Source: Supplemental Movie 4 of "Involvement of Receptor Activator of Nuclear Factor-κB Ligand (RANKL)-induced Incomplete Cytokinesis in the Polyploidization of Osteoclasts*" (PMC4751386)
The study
The authors culture bone marrow-derived macrophages from mice carrying the Fucci cell cycle reporter, stimulate them with RANKL (the cytokine that drives osteoclast differentiation), and track single cells to ask how polyploid osteoclasts arise.

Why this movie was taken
To follow individual cells and their fates over a long period. Cells are in a glass-bottom dish with RANKL (150 ng/ml) and M-CSF (60 ng/ml) at 37 °C. Grey is phase contrast. Red (mKO2-Cdt1) marks nuclei in G0/G1; green (mAG-geminin) marks nuclei in S/G2/M; some cells show neither. Single panel, joined from several neighbouring fields, 20× objective, one image every 5 min. According to the legend, a yellow arrow marks the followed cell. No clock or scale bar is visible in the first and last frames; the starting time after RANKL is not stated. The joined field fits Movies 2 and 4; file order favours 4. It does not fit the two-panel Movie 5.

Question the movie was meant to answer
What happens over time to the tracked cell and any progeny, in nuclear number, cell cycle colour, and interactions with neighbours?

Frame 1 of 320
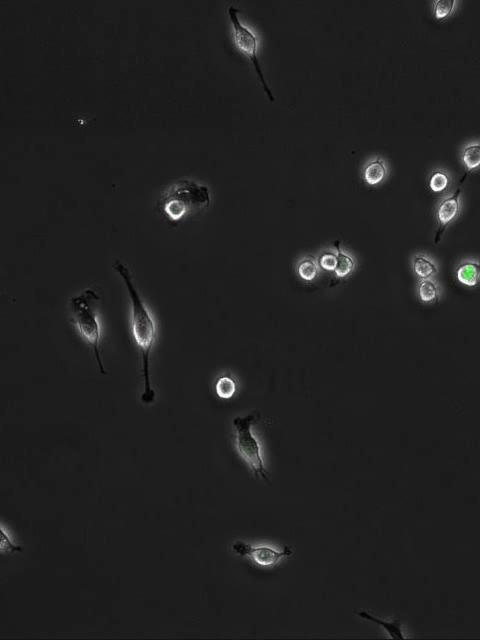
These are bone marrow-derived macrophages, the precursors of osteoclasts. From other work, M-CSF keeps them alive and dividing, while RANKL acts through RANK and NFATc1 to switch on osteoclast genes, including those for cell fusion. Multinucleated cells are classically explained by fusion of precursors, but a cell that copies its DNA and then fails to complete division would also become polyploid. The Fucci reporter helps separate these routes: Cdt1 accumulates in G1 and is destroyed as S phase begins, while geminin builds up through S/G2 and is degraded late in mitosis. Following one lineage for about 27 hours can show whether extra nuclei come from within a cell or from a neighbour.

For now the population is sparse and no cell is clearly multinucleated, so it looks like an early precursor stage. Several cells are stretched between thin processes with spread, ruffled-looking ends, as in migrating macrophages; others are compact and round, which could mean weak adhesion, mitosis or poor health. One rounded cell has strong nuclear geminin, placing it in S/G2/M; a few others show at most a trace, and Cdt1 is barely detectable, so most cannot be staged. A few cells touch, but contact alone is not fusion. The tracked cell is not yet marked.

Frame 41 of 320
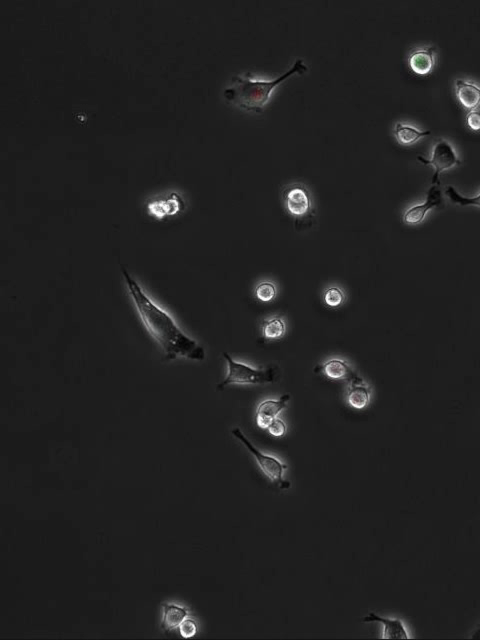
The precursors are crawling, meeting and separating, with no fusion demonstrated over these roughly 200 minutes, and at least two of them divide. One stays tightly round for over two hours with geminin filling its body, loses it by about 160 minutes, and 15 minutes later has become two pressed-together bodies. That order, geminin lost just before the split, fits a prolonged mitosis ending in APC/C activation and cytokinesis better than apoptotic blebbing, although the pair is still irregular and lobed. A larger cell at the lower edge rounds up with strong geminin and is replaced by two geminin-negative cells within five minutes, the same sequence at a normal pace.

Small compact cells gather in pairs and chains, then disperse; many are clearly mobile, so roundness does not generally mean poor health. A geminin-positive cell and its unlabelled companion touch closely at first, yet a similar geminin-positive cell is later alone, suggesting that contact can be transient. The large elongated cell keeps shifting its ruffled front from one end to the other, probably by moving its actin-driven protrusion, without visible Fucci signal.

Cdt1 is now clear in a spread cell and faint in two touching cells, placing them in G0/G1. A compact cell looks two-lobed, but overlap, engulfment and incomplete division remain possible. The tracked cell is still unmarked.

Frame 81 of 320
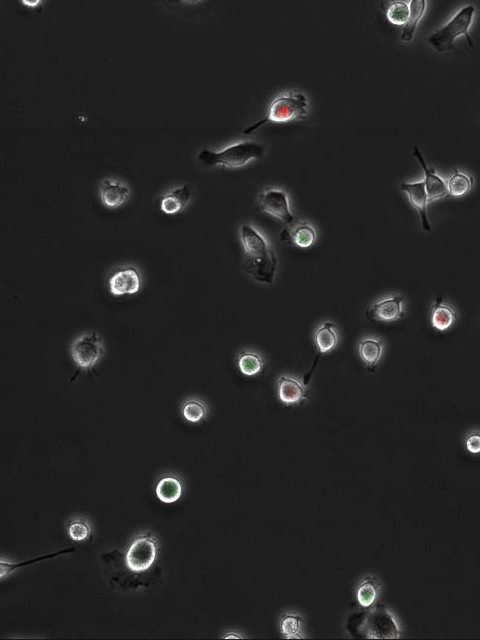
Precursors keep cycling in the presence of RANKL, and a cell that probably has two nuclei is already present. The lobed pair from the long-rounded cell resolves into two touching round cells, which separate and then spread, so cytokinesis is well supported and apoptosis unlikely. The daughters show neither marker, as expected in early G1, after geminin is destroyed and before Cdt1 accumulates.

A large ruffled cell enters near the lower corner with two separate faint Cdt1 patches in one body, so it is probably binucleate and in G0/G1. It crawls across the lower field for about 100 minutes and leaves. Some 35 minutes later a similar large cell enters at the same edge, with a trace of Cdt1 that soon gives way to weak geminin. If this is the same cell, it has gone from G1 into S phase, but the time off-field leaves identity inferred.

The elongated crawling cell gains geminin, rounds up with strong signal, then loses it within about 35 minutes and becomes compact and lobed. This suggests late mitosis, when APC/C destroys geminin, although two daughters are not yet resolved.

Cdt1 keeps strengthening in the single spread cell, consistent with prolonged G0/G1, and several smaller cells carry geminin. Neighbours still touch and part, with no demonstrated fusion, and the tracked cell remains unmarked.

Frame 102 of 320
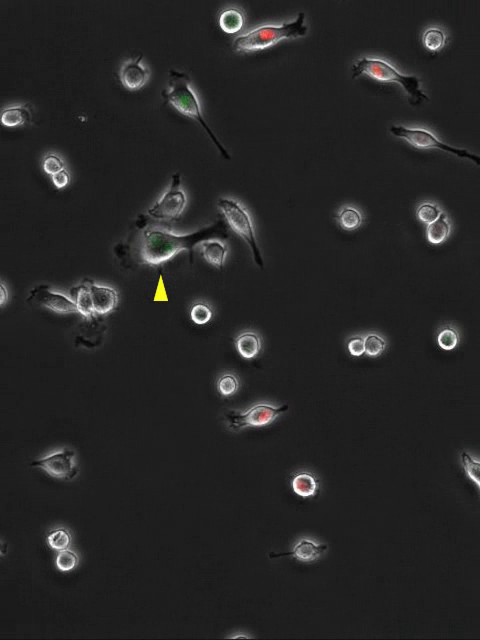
The tracked cell, now marked by the arrow, has two nuclei in one cytoplasm and is taking both through S/G2 together. It is the large ruffled cell that crawled up from the lower part of the field, and so may be the binucleate G0/G1 cell that crossed there earlier. Its geminin is weak and fluctuating at first, then from about 65 minutes strengthens into two neighbouring patches of similar brightness. Two nuclei sharing a cytoplasm receive the same cyclin–CDK and APC/C signals, which probably explains the match. One deeply lobed nucleus is less likely but not excluded. The second nucleus could come from failed cytokinesis or fusion, since its origin is not seen.

The cell keeps broad, probably actin-driven ruffles and touches several neighbours, but their outlines stay distinct, so fusion is not shown. Elsewhere, the compact lobed cell resolves into two round cells that separate, favouring completed division over failure. Several spread cells carry strong Cdt1, so G0/G1 and cycling precursors coexist under RANKL.

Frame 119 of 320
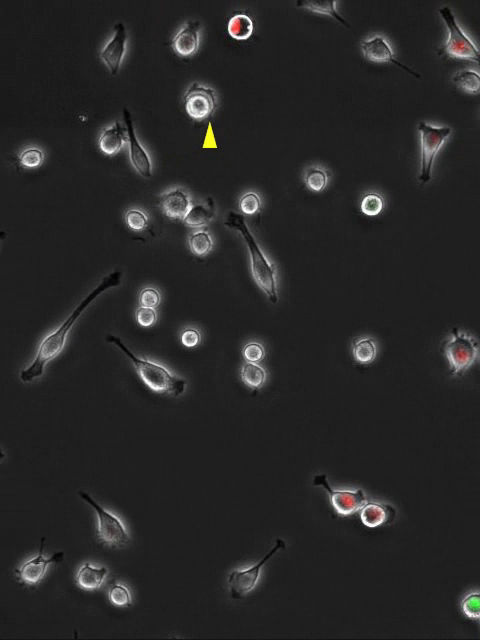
The tracked cell takes both nuclei into one shared mitosis. Geminin stays modest for 35 minutes, then strengthens within about 15 minutes into two bright, round, separate nuclei in one cytoplasm, so the cell is clearly binucleate. They brighten together, as expected in late G2 under common cyclin-CDK control, although a focus change may exaggerate the speed. At 65 minutes the cell has withdrawn its broad ruffles and rounded up, and geminin fills it evenly. The total signal barely changes while it spreads from two spots to the whole cell, which fits breakdown of both nuclear envelopes releasing the reporter.

The round stage lasts about 15 minutes. Between one image and the next, geminin falls to background, fitting APC/C activation. The cell is still one body, with a ruffled rim beginning to spread around a bright, rounded centre. No furrow or separate sister is seen, so cytokinesis could still follow or fail. The chromosomes are unlabelled, so their arrangement on one or more spindles is unknown.

Neighbours touch and part without visibly merging with it, so fusion does not explain this change.

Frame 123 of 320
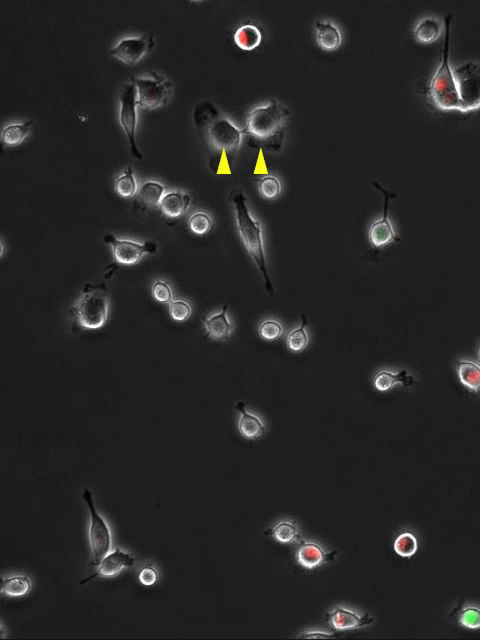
The tracked binucleate cell completes division into two daughters, so its shared mitosis ends in cytokinesis rather than failure. Five minutes after the last note, one daughter is already spread with ruffles, while its sister remains a tight, highly refractile ball at its edge. The ball flattens only in the final five minutes. The earlier "one body" was therefore probably two daughters stacked, with the furrow hidden between them. The delay suggests that the upper daughter regained adhesion to the glass later.

The pair is now joined by a thin strand, probably the intercellular bridge awaiting abscission, which the two cells may stretch as they crawl apart. Neither shows Fucci signal, as expected in early G1.

If both nuclei's chromosomes joined one bipolar spindle, each daughter could hold a single nucleus with doubled DNA; two separate spindles could instead give binucleate daughters. Their nuclei cannot be counted reliably yet, and no neighbour fuses with them.

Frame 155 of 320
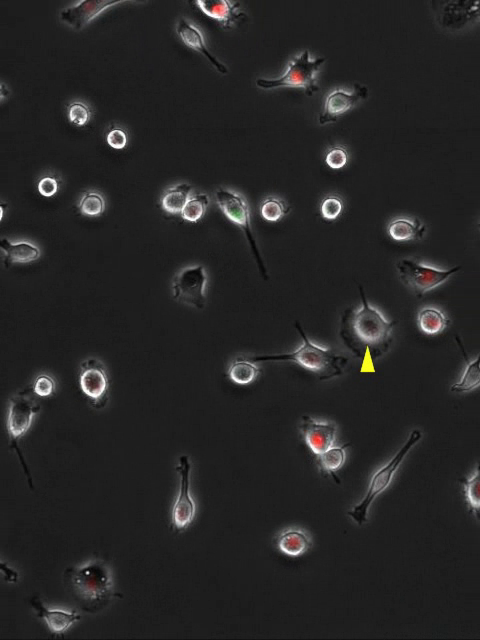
The two daughters separate for good, and the marked one returns to crawling as an independent cell that starts to show Cdt1. At first they migrate in opposite directions while still joined by a strand, which they draw out straight over many cell widths. It is still taut at 60 minutes and broken five minutes later, leaving a short, kinked tail on the marked daughter. This fits late abscission of an intercellular bridge, with crawling probably supplying the tension, although the midbody and cut are not resolved. The sister crawls away on the far side and probably leaves the field.

The marked daughter then alternates between broad ruffling, a stretched form and a round cell with a spread rim. Phase contrast does not show how many nuclei it holds, so one shared spindle and two separate spindles both remain possible. It has neither marker for about 100 minutes, as expected in early G1, and faint nuclear Cdt1 is visible by 155 to 160 minutes.

Geminin rises in a nearby elongated cell, so that precursor is entering S phase. More neighbours carry Cdt1, but no cell visibly fuses with the marked daughter.

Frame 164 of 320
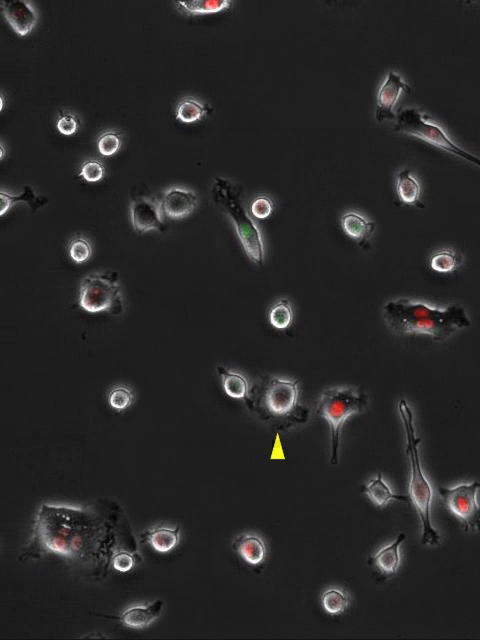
Two G0/G1 neighbours of the tracked cell fuse, giving the first convincing evidence here of a binucleate cell formed by joining separate precursors. A spread Cdt1-positive cell and a round one touch within 10 minutes. By 20 minutes a single outline surrounds both, and from 25 to 30 minutes one widely spread body carries two adjacent Cdt1-positive nuclei. Overlap is unlikely, because the pair stays joined and moves as one cell. From other work, RANKL induces the fusogen DC-STAMP through NFATc1 and c-Fos (PMC7461040); it is not imaged here.

The Cdt1-positive cell near the lower edge probably fuses too. It has one nucleus at first, is surrounded by smaller cells, including a round Cdt1-positive one, from about 15 minutes, and emerges at 35 minutes with about three nuclei in much wider cytoplasm. No rounding or geminin intervenes, so incoming precursors are the better source, though the merging membranes are hidden in the crowd.

The marked daughter alternates between stretching and rounding, and its nuclear Cdt1 grows stronger, showing progress through G1. It meets two Cdt1-carrying neighbours and parts from both, so contact and G1 state alone are not sufficient for fusion.

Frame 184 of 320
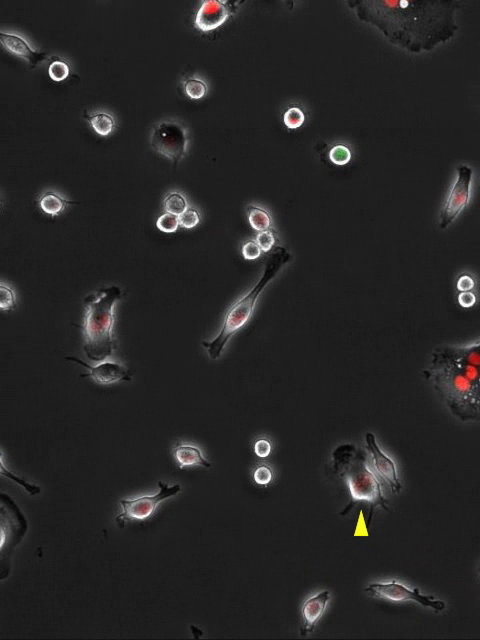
Division and fusion now run side by side under RANKL, and the marked daughter does neither while it moves deeper into G1. Its nuclear Cdt1 rises roughly fourfold. As the signal strengthens it lengthens into an oval nearly twice as long as a single neighbour's nucleus, with two peaks in several images. Two touching nuclei are therefore likely, although one lobed nucleus would look similar. No neighbour merges with the cell in this interval, so both could date from its birth. It alternates between ruffled and stretched shapes and ends against a slender neighbour, with both outlines distinct.

Three geminin-positive precursors round up and are each replaced by two round, geminin-negative cells, the last within one image, as expected when APC/C activity leads into cytokinesis. One is probably the elongated cell seen entering S phase earlier.

The fused binucleate cell probably gains a third nucleus. It leaves the field, a strongly Cdt1-positive mononucleate cell heads the same way, and soon afterwards a wide cell there carries three such nuclei. The join is off-field, so identity is inferred. The large lower cell shows at least four weakly Cdt1-positive nuclei before leaving, strengthening its multinucleated identity.

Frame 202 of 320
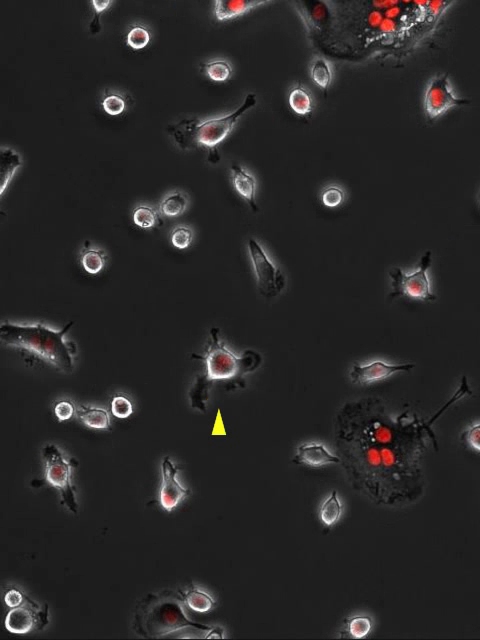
The marked daughter stays a separate G0/G1 cell, with no fusion here. A slender neighbour parts from it within 10 minutes, and two or three small round cells then touch its body or the tip of its tail and separate again. For one image two arrows point near it, but both lie beneath a single continuous cell as the marker changes position, so they do not show a joining partner. It stretches out a long tail, rounds and spreads again as one unit. Its Cdt1 rises slowly with no sudden gain, as a merging Cdt1-positive cell would give. The signal is again oval, with two peaks early and late, which favours two nuclei already present before these contacts.

The trinucleate cell returns fully into view. Its three strongly Cdt1-positive nuclei stay close together in wide, thin cytoplasm, confirming a multinucleated G0/G1 cell. A much larger vacuolated cell entering from above carries at least eight such nuclei, fitting an osteoclast-like state; how it formed is unseen. A crawling cell near the opposite edge is also binucleate.

One geminin-positive precursor loses geminin and becomes two cells, so division continues.

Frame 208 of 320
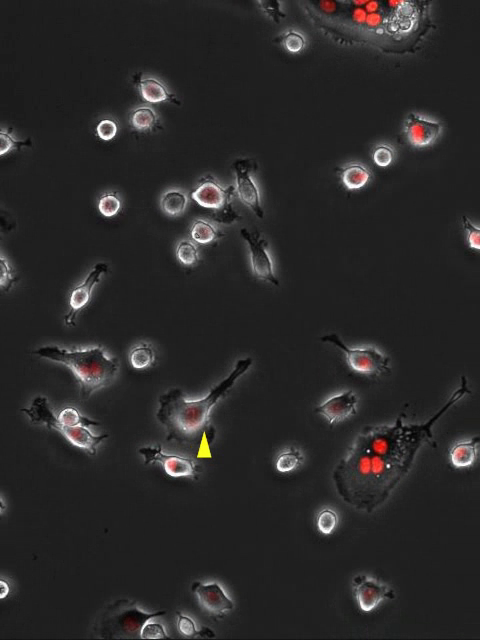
The marked cell stays one continuous body and keeps its G0/G1 state for another 30 minutes. It draws in its several arms, becomes compact by 10 minutes, then repolarises with a broad ruffled front and a long thin tail, moving as one unit. Its Cdt1 is steady in amount, and when the cell lies flatter the signal shows two adjoining peaks along its length, supporting two touching nuclei, although one lobed nucleus is not excluded. A smaller Cdt1-positive cell comes up against its edge late on, with both outlines still distinct.

The crawling binucleate cell clearly holds two adjacent Cdt1-positive nuclei. It contacts small precursors and lets go of them, so being multinucleated does not make every contact fusogenic. The trinucleate cell narrows its wide lamella while keeping its three nuclei clustered. In the giant cell, small vacuoles give way to fewer, larger ones, probably by endocytic vacuole fusion. No geminin-positive cell is evident now.

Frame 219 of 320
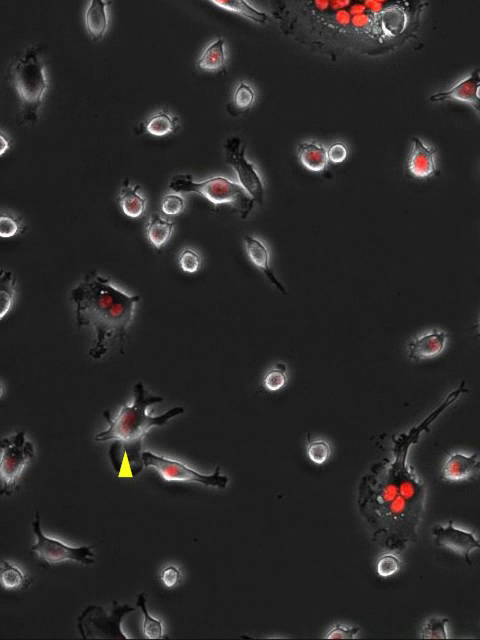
The marked cell remains a single G0/G1 body for another 55 minutes, with no change in its nuclear content. It withdraws its long tail and rounds up with a broad lamella, then sends out several branching arms, probably by actin-driven protrusion competing with contraction. Cdt1 stays in one oval central patch of constant size and amount, with two peaks at times, so two closely apposed nuclei remain more likely than one. An elongated Cdt1-positive neighbour ends against its thin edge, with the two bodies still distinct.

The binucleate cell fans out, then becomes ruffled, keeping its two Cdt1-positive nuclei side by side. The trinucleate cell's nuclei rearrange within their cluster as its body shifts away from a long, persistent tail; microtubule motors probably keep them together. The giant cell's vacuoles consolidate into one dominant vacuole.

A Cdt1-positive precursor rounds up and appears to respread as one cell, so rounding here need not mean mitosis. Geminin is still not evident, and no new fusion is clear.

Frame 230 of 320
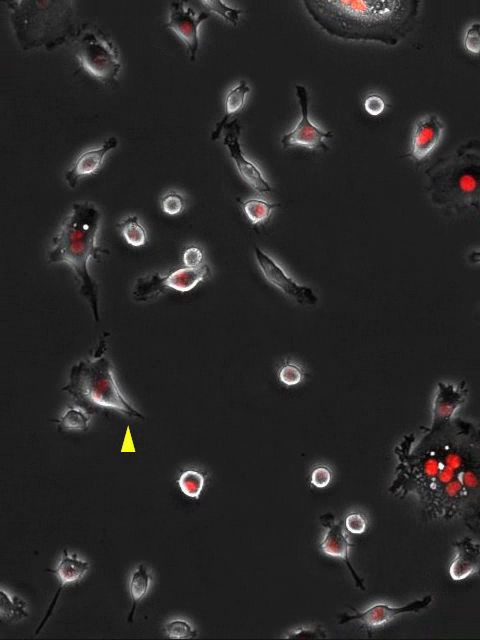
The trinucleate cell keeps growing, probably by two successive fusions, while the marked cell does not visibly change its nuclear content. For 20 minutes the former has only its three strongly Cdt1-positive nuclei, as a rounded Cdt1-positive neighbour comes up beside it. By 30 to 35 minutes a dimmer fourth nucleus lies within its body, and 10 minutes later at least five share one ruffled cytoplasm. No rounding or geminin precedes this, so mitosis is unlikely and incoming precursors are the better source, although the merging membranes are not resolved. It then spreads, and another small Cdt1-positive cell now presses against its edge, so far still recognisable.

The marked cell retracts its branched arms and rebuilds a broad ruffled front, with Cdt1 still in one central patch. Its elongated neighbour rounds up and parts from it. The binucleate cell polarises, aligning its two nuclei along its length, and its trailing tail comes close to the marked cell without merging.

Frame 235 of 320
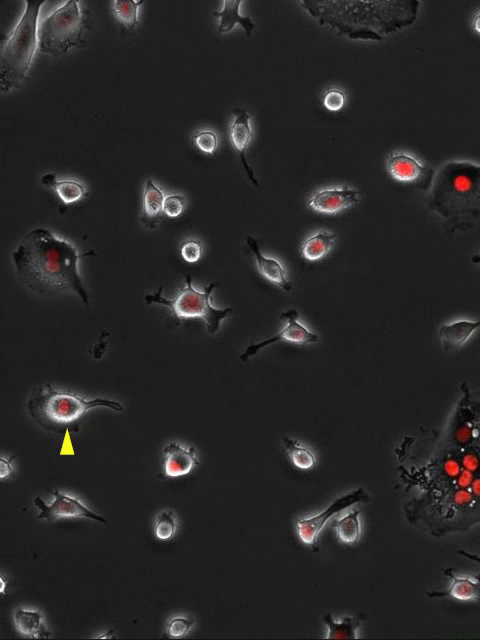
The large multinucleated cell probably completes another fusion. The small Cdt1-positive cell at its edge loses its separate outline over the first 10 to 15 minutes, and its dimmer nucleus then moves inward. It now lies close to the five bright nuclei, giving at least six in one cytoplasm. The dimmer Cdt1 helps identify the newcomer, and the inward shift probably reflects microtubule-motor transport in the shared cytoplasm. The merging membranes are still unresolved.

The marked cell stays a separate G0/G1 cell. Its small round neighbour leaves within 10 minutes, and the marked cell then gathers into a compact body with a thin lamella and a long tail. Cdt1 remains in one central area, so its nuclear number is still unsettled.

The binucleate cell withdraws its tail and fans out, keeping its two nuclei together. A branching Cdt1-positive precursor also parts from a round neighbour, again showing that contact alone does not ensure fusion. No geminin-positive cell is evident.

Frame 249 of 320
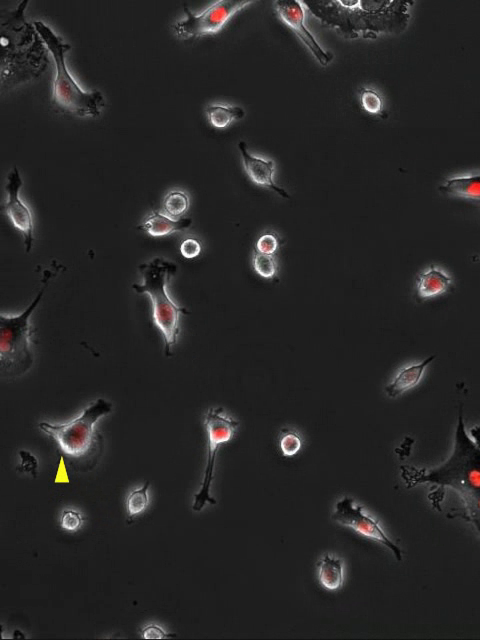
The marked cell reorganises its shape but stays in G0/G1, with no fusion of its own. In the first 25 to 35 minutes it stretches into a long bipolar form, then contracts into a compact body with two upper arms and a broad, thin lamella on its lower side. The lamella persists to the end, probably through renewed actin assembly and adhesion there. As the cell flattens, its Cdt1 signal broadens and again shows two peaks, while its amount rises only slightly, favouring two apposed nuclei seen more clearly rather than a new one. A precursor below it extends a thin process toward it, then withdraws.

Elsewhere a strongly Cdt1-positive cell probably fuses with a large, similarly labelled neighbour. Their edges meet by five minutes and are joined by a broad, continuous bridge by 10, with one nucleus at each end. The bridge then thins to a strand, and the smaller body is drawn along it out of the field, so the end of the process is not seen.

The large multinucleated cell crawls mostly out of view, so its visible nuclei fall without any real loss, and a Cdt1-positive precursor comes near its edge and moves away unfused. The binucleate cell keeps both nuclei together while leaving. Geminin is absent until a faint trace appears in one small precursor at the end.

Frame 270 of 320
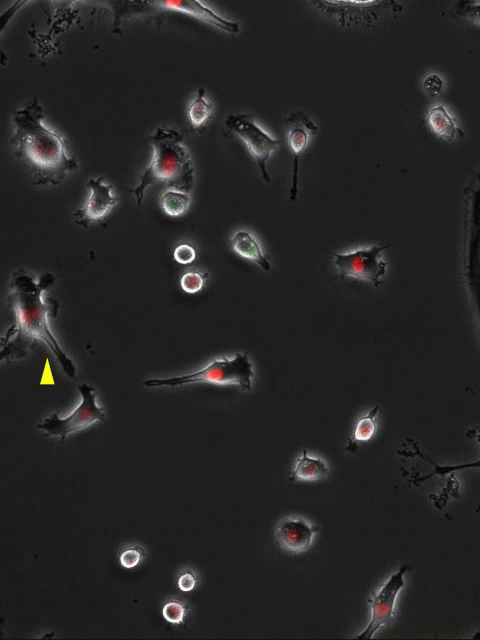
A new fusion occurs near the marked cell, while the marked cell itself stays in G0/G1 without a join. Within 10 to 15 minutes, a spread Cdt1-positive precursor moves onto a small Cdt1-positive cell. The small cell no longer appears separately, and two adjacent Cdt1-positive nuclei now share one body. They stay together for the rest of the interval as it ruffles, elongates and gains a bright refractile inclusion, favouring fusion over overlap. It also touches another Cdt1-positive cell and parts from it.

The marked cell spreads, then builds a broad ruffled front and long tail and crawls to the field edge. Its Cdt1 signal is now clearly paired in the flattened cell while its amount stays about the same, favouring two nuclei that were already there. A weakly Cdt1-positive neighbour comes up beside its base, then spreads away intact.

Geminin becomes visible in at least three small precursors, placing them in S/G2 and showing that cycling resumes after a stretch with almost none. A vacuolated cell with several Cdt1-positive nuclei passes briefly through view, origin unseen.

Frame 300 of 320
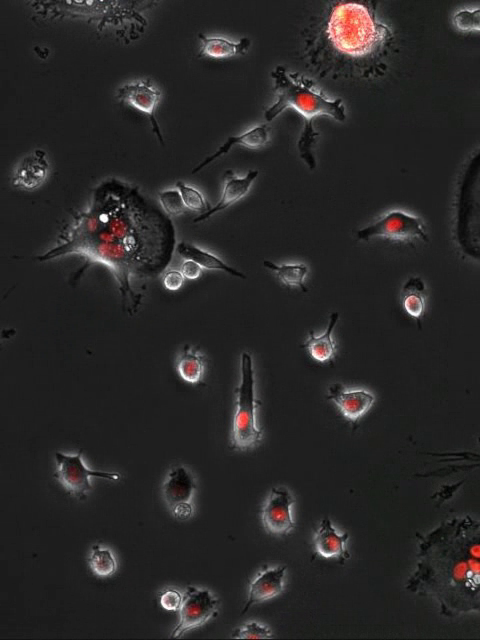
The marked cell fuses with the neighbouring binucleate G0/G1 cell, so a daughter of the binucleate cell's division is now part of an osteoclast-like cell. The partner, followed by its paired nuclei and refractile inclusion, is the cell made by fusion of two precursors in the last interval. The two approach and are still separate at 80 minutes, each holding a pair of Cdt1-positive nuclei. By 85 to 90 minutes their bodies share one ruffled front, and one cytoplasm holds four nuclei, two from each. The nuclei then gather and the body spreads as one. A weakly Cdt1-positive cell, first joined by a thin process, is drawn in by 130 to 140 minutes, and a dimmer peripheral nucleus brings the count to five, probably a second fusion. No geminin or rounding precedes this, so mitosis is unlikely.

Four faintly geminin-positive or unlabelled precursors each become a pair of cells, so those in S/G2 went on to divide while their neighbours fused. The vacuolated giant above grows vast vacuoles, its Cdt1 signal smears between them, and within about 10 minutes it loses them and contracts, perhaps by rupture or dying.

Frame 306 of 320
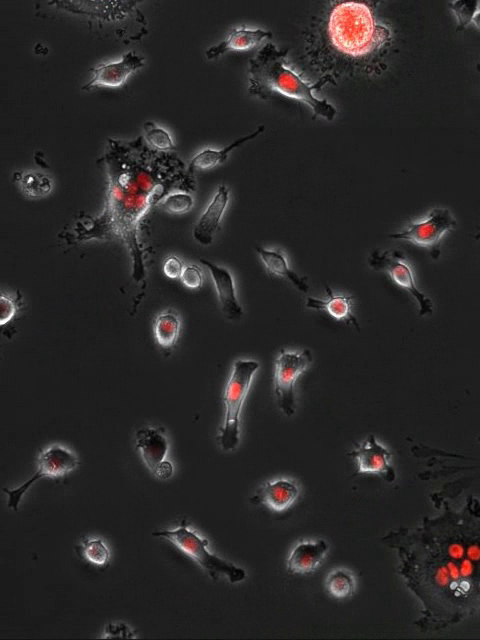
The multinucleated cell formed by the marked daughter stays in G0/G1 and changes shape without a demonstrated new fusion. Followed by continuity because no arrow is visible, it keeps its broad, smooth-edged lamella for about 15 minutes. It then draws this into a narrower, heavily ruffled body with trailing arms, probably as actomyosin contraction overtakes actin-driven spreading. About five Cdt1-positive nuclei stay clustered in one cytoplasm, supporting a stable fused cell rather than stacked neighbours.

Two small precursors without Fucci signal, probably recent sisters, move apart along its edge and end pressed against it. Both outlines survive. Newly divided cells may not yet be fusion-competent, but 20 minutes of contact is too short to tell.

The large cell at the lower edge reveals at least six Cdt1-positive nuclei, through movement into view rather than a visible fusion. The contracted giant above remains rounded and immobile, its signal diffuse rather than nuclear, which strengthens the reading that it is dying. Geminin is not evident in the motile precursors.

